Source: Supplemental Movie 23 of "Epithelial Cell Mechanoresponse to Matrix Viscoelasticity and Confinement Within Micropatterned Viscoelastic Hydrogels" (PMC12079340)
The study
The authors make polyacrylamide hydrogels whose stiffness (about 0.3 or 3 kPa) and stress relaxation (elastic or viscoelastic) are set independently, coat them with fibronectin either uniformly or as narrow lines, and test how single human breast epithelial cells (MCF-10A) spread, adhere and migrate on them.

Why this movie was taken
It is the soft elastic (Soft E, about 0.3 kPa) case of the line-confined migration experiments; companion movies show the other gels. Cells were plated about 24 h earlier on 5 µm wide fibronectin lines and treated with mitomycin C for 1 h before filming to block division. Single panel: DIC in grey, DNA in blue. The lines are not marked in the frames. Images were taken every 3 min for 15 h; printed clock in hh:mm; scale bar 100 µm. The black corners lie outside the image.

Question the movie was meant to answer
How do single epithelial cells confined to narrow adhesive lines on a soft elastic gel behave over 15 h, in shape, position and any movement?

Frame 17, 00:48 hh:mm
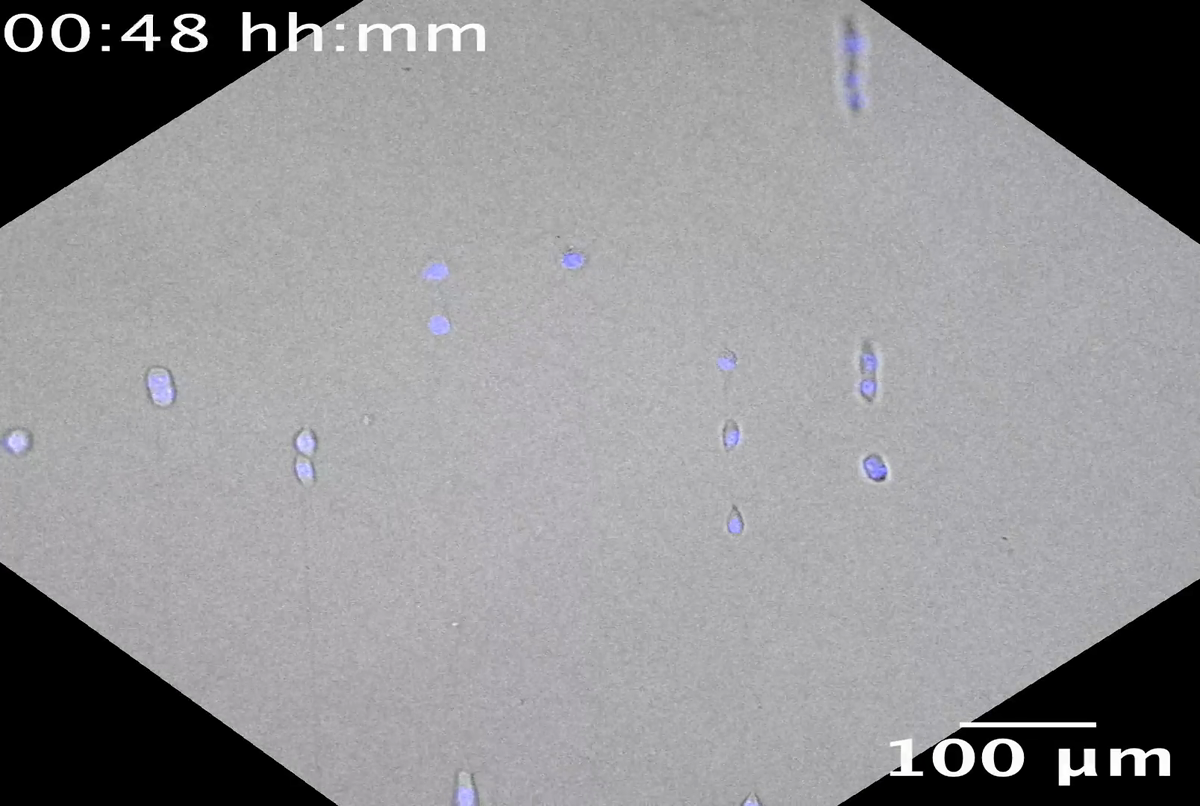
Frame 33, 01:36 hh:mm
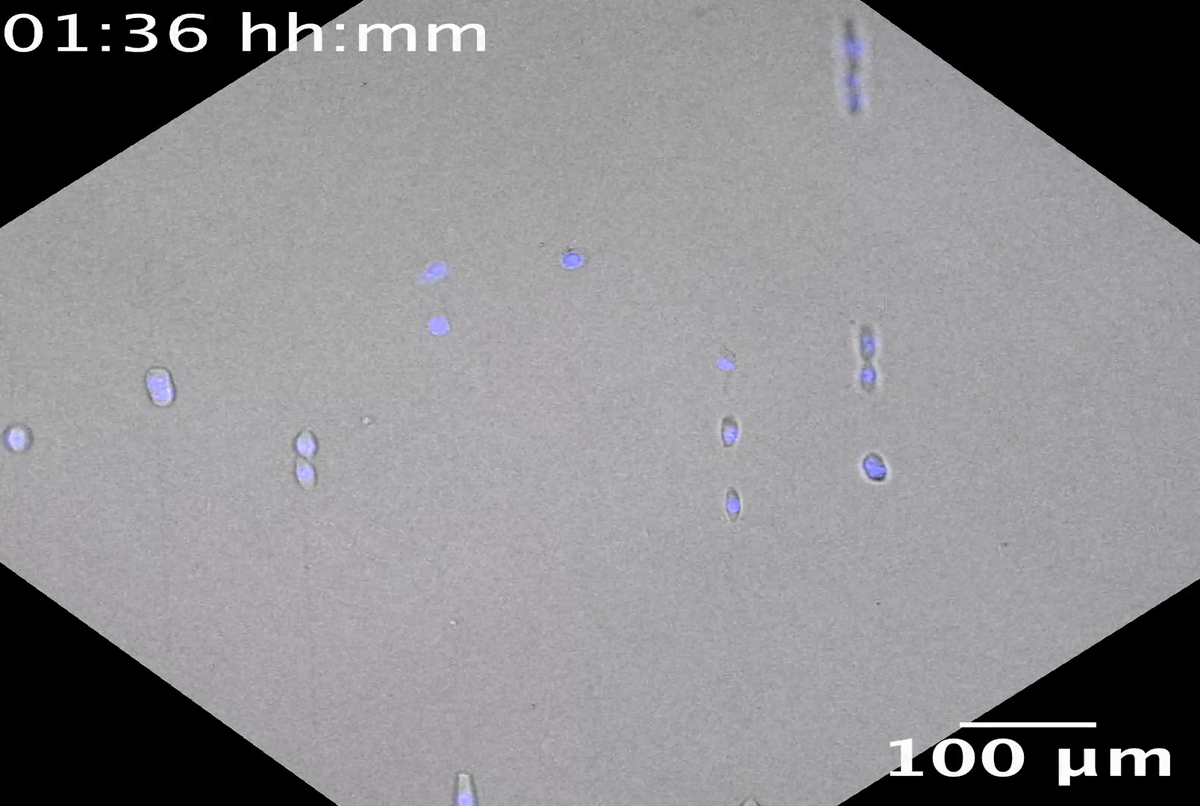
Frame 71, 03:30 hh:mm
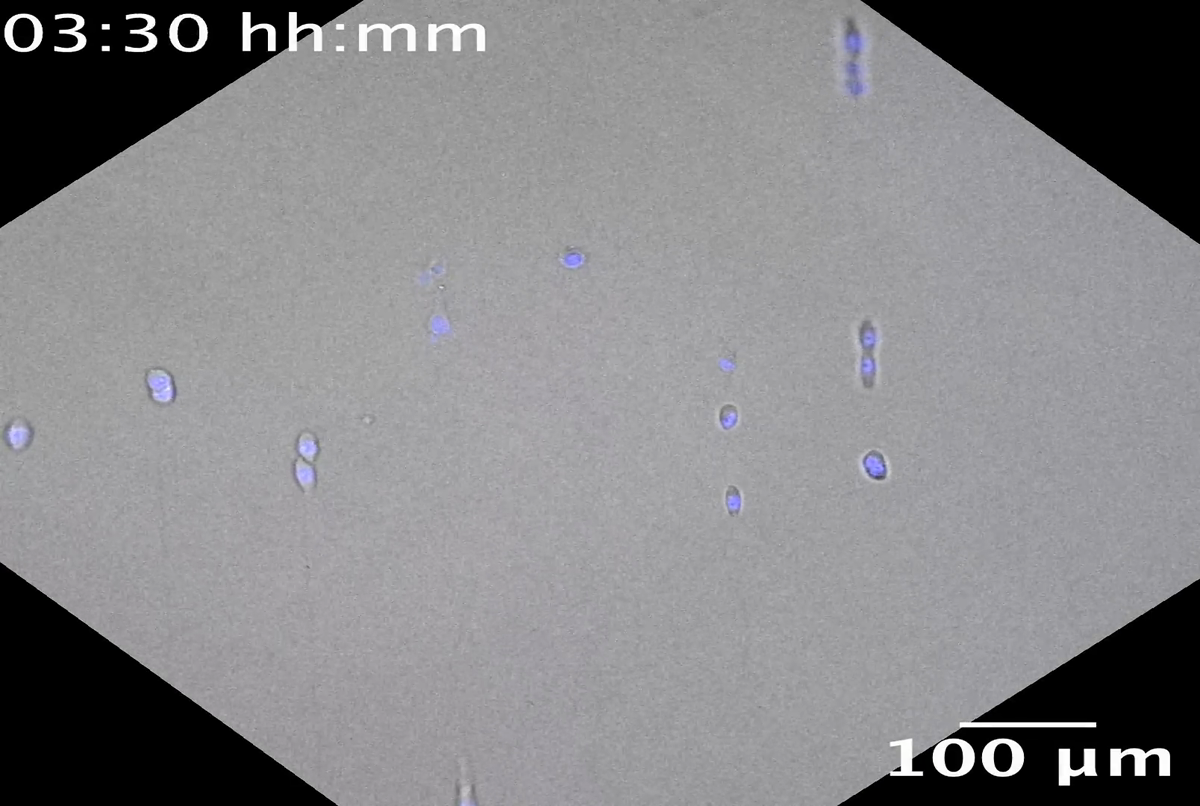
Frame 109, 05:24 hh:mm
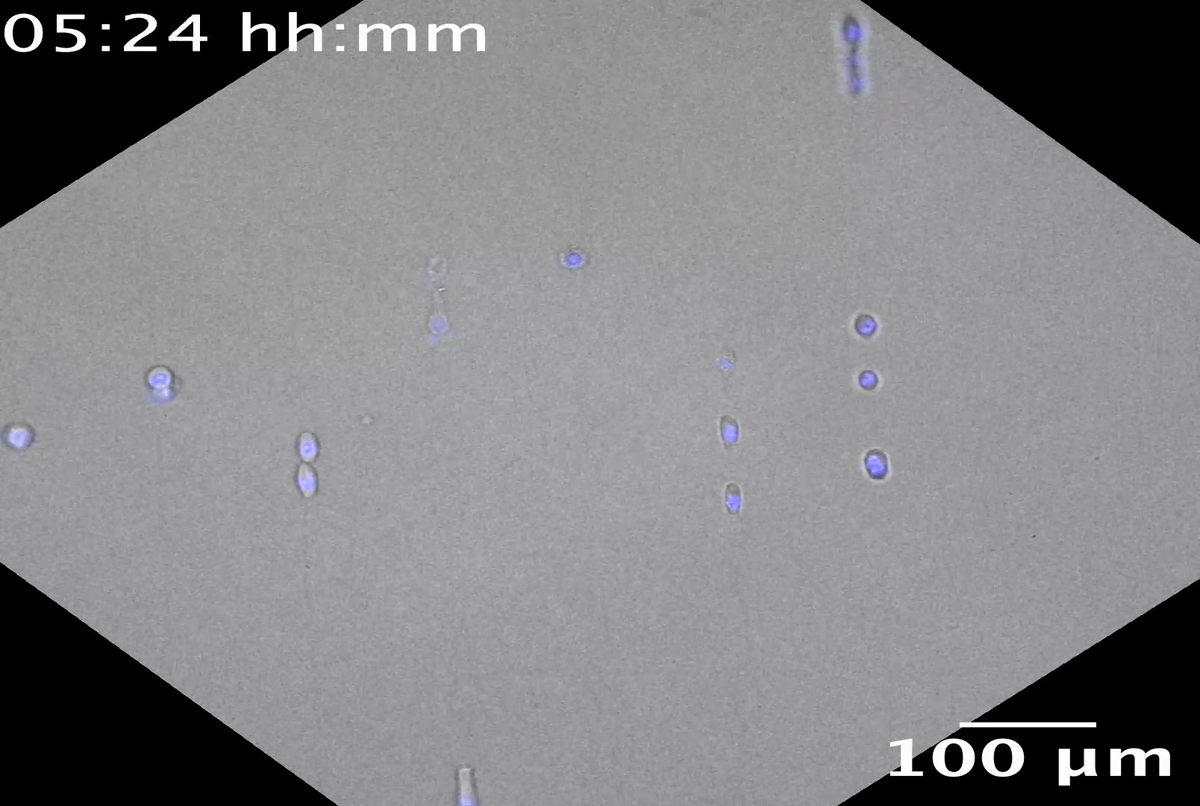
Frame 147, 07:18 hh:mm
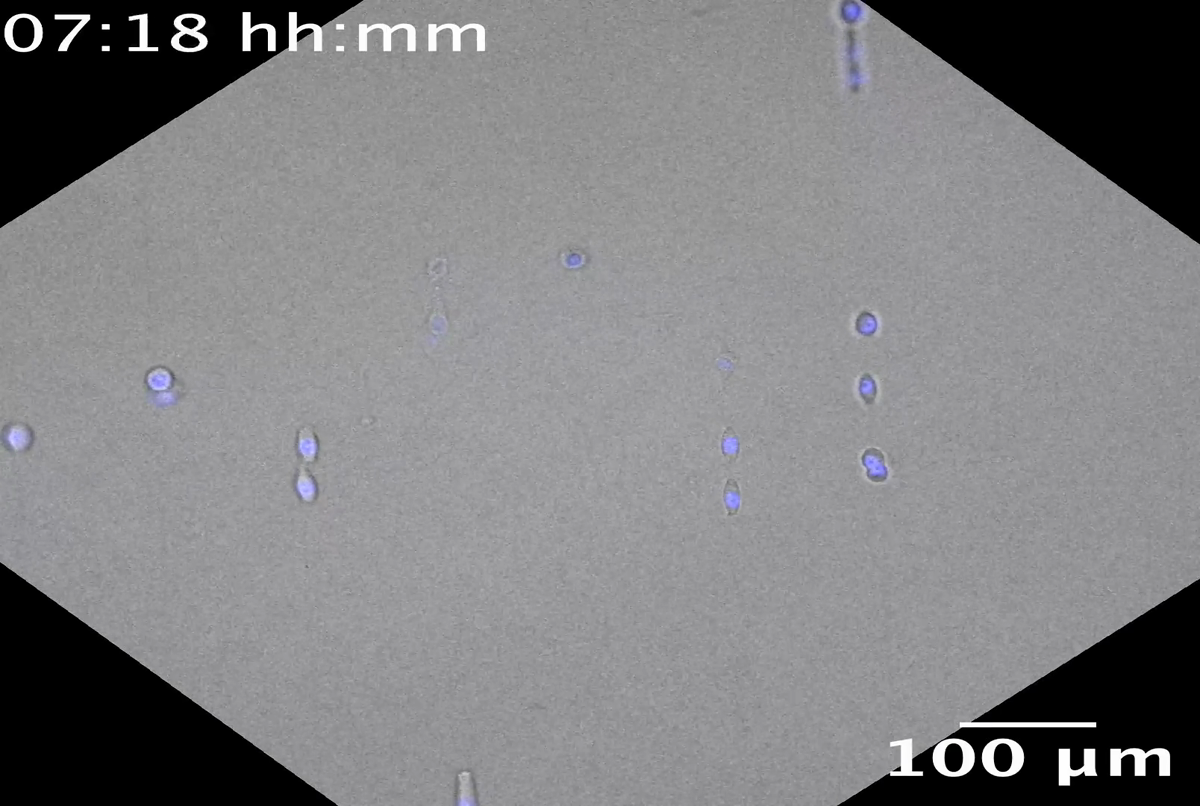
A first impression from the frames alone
Two unconnected cell groups collapse within about 3–6 minutes of each other. Seen: the right-hand pair's contact is gone by 04:06 and both cells are round by 04:09. The two-nucleus body on a distant line shortens abruptly between 04:06 and 04:09, after hours of near stillness. The contact sheets bracket both changes between 03:51 and 04:15; exact minutes come from the notes. Two of the most abrupt events in 15 h therefore nearly coincide with no visible contact between the groups. Inference: a shared jolt, focus correction, temperature or medium disturbance, or light stress may have tipped marginally attached cells over. If so, the break is not purely a measure of junction tension. Chance is also possible, because several other cells did not react and the pair was already stretching at 03:48.

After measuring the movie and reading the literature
Two cell groups changing together: probably coincidence
Two far-apart cell groups do change shape within minutes of each other, and a third pair briefly loses contact at the same time, but the pictures show no lasting jolt or refocus and clusters like this are common by chance in this movie.

The decisive tests, microscope logs and sister positions of the same run, cannot be run. What follows rests on one movie.

On this soft gel the cells hold loosely and mostly stay put, yet change shape often. The first reader noticed that a pair on the right lost contact just before a two-nucleus body far to the left shrank, and asked whether one disturbance had hit both.

The timing is real. The pair's nuclei were 20 µm apart at 03:30, 28 µm at 03:54, 32 µm at 04:00 and 42 µm at 04:06. The neck thinned from about 03:51 and was gone at 04:06. The distant body lost a quarter of its length in one step, 04:06 to 04:09. It looks as if one lobe swung over the other, then reappeared below as an out-of-focus shape that faded over hours; that the lobe is a second cell is inference. The pair therefore pulled apart gradually while the body flipped abruptly, and a trigger at the flip could not have begun the separation.

A recount also found a third change: the left pair briefly lost contact at 04:03. So 3 of 10 tracked regions reacted at 04:03-04:09 and 7 stayed quiet. This counts against pure chance and I lowered my confidence for it. But three regions reacting so closely also occurs at two other times in this movie, and in 96% of movies with the tracks shuffled. Given the body's flip, two of nine other regions reacting has P=0.18. Pairwise clustering was not above shuffled tracks at any threshold (P 0.17 or higher). Two prespecified events would fall this close only 1.7% of the time, but these were picked after viewing.

The field shows no lasting jolt. Still cells moved less than a pixel per step, with routine sub-pixel jitter, and their sharpness held. A planted one-pixel shift and a planted blur were both detected. A knock that settled between frames would be missed.

Separations and round-ups recur: the left pair near 06:24, 07:09 and 11:09, the top-right group from about 09:00. None of four companion movies can test a shared disturbance. The passages read and Figure 4 do not mention the event.

Contact thinning and sudden separation under tension is known in neural crest, and joint recoil of touching partners in fly blood cells. Chance is the best reading (about 80%); a brief invisible disturbance stays possible but unsupported. Junction tension was not measured, so the break cannot be read as its gauge.

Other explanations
(a) Brief stage jolt, vibration or autofocus move: about 7%. For: motorised multi-position stage; 3 of 10 regions change at frames 82-84. Against: no lasting shift or blur with planted ones detected; 7 of 10 regions quiet, including the cell directly below the pair. A jolt that settles between frames is not excluded.
(b) Temperature, medium or flow disturbance: about 5%. For: the same 3 of 10. Against: median z of 8 other regions -0.18 to 1.02 at frames 81-84; 88-92 as high with no distant collapse. No log to test it.
(c) Cumulative light stress or mitomycin as a synchroniser: about 6%; plausible as background fragility. For: cells at upper left fade and fragment early. Against: both groups persist for hours and the lower cell of the pair re-elongates by frame 150. No unlit control exists.
(d) Elastic coupling through the gel, about 0.5 mm apart: under 1%; the nearest cell does not react.
(e) Codec or compositing artefact: under 1%; no duplicate frames and near-constant border.

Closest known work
Nearest opened: PMC5988567: neural crest pairs thin their contact, build tension across it and separate. Same: progressive thinning then loss of contact in a pair. Differs: migrating neural crest with measured traction; here MCF-10A on soft lines, with no force measured.
PMC4398973 (opened): Drosophila hemocytes retract synchronously and recoil on separating. Same: both partners recoil together. Differs: synchrony is between touching partners, not distant groups.
PMC12079340 (source, opened): same movie; no report of it in the passages read.
PMC5161303 (not opened; abstract): model of collisions on line patterns.
PMC8718804 (not opened; abstract): blue light alters motility, relevant to rival (c).
None of 6 searches returned a paper on coincident collapse of unconnected groups. Left as new: only an anecdotal coincidence in one movie, not above chance.

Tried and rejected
First region boxes were misplaced and a registration option failed; redone. Gel-debris tracking is noisy: only the speck at (369,420) is fairly reliable, with shifts up to 0.7 px, including -0.7, 0.6 px at frame 82; still cells were used instead. The cross-movie tile comparison shows 7 active tiles at frame 82 in Stiff V (its second-highest value; maximum 8), but those cells migrate continuously and its background does not track this movie, so it was not counted as a shared event. Changes at frames 91 and 181 in several regions coincide with high-frequency noise rises and were discounted.

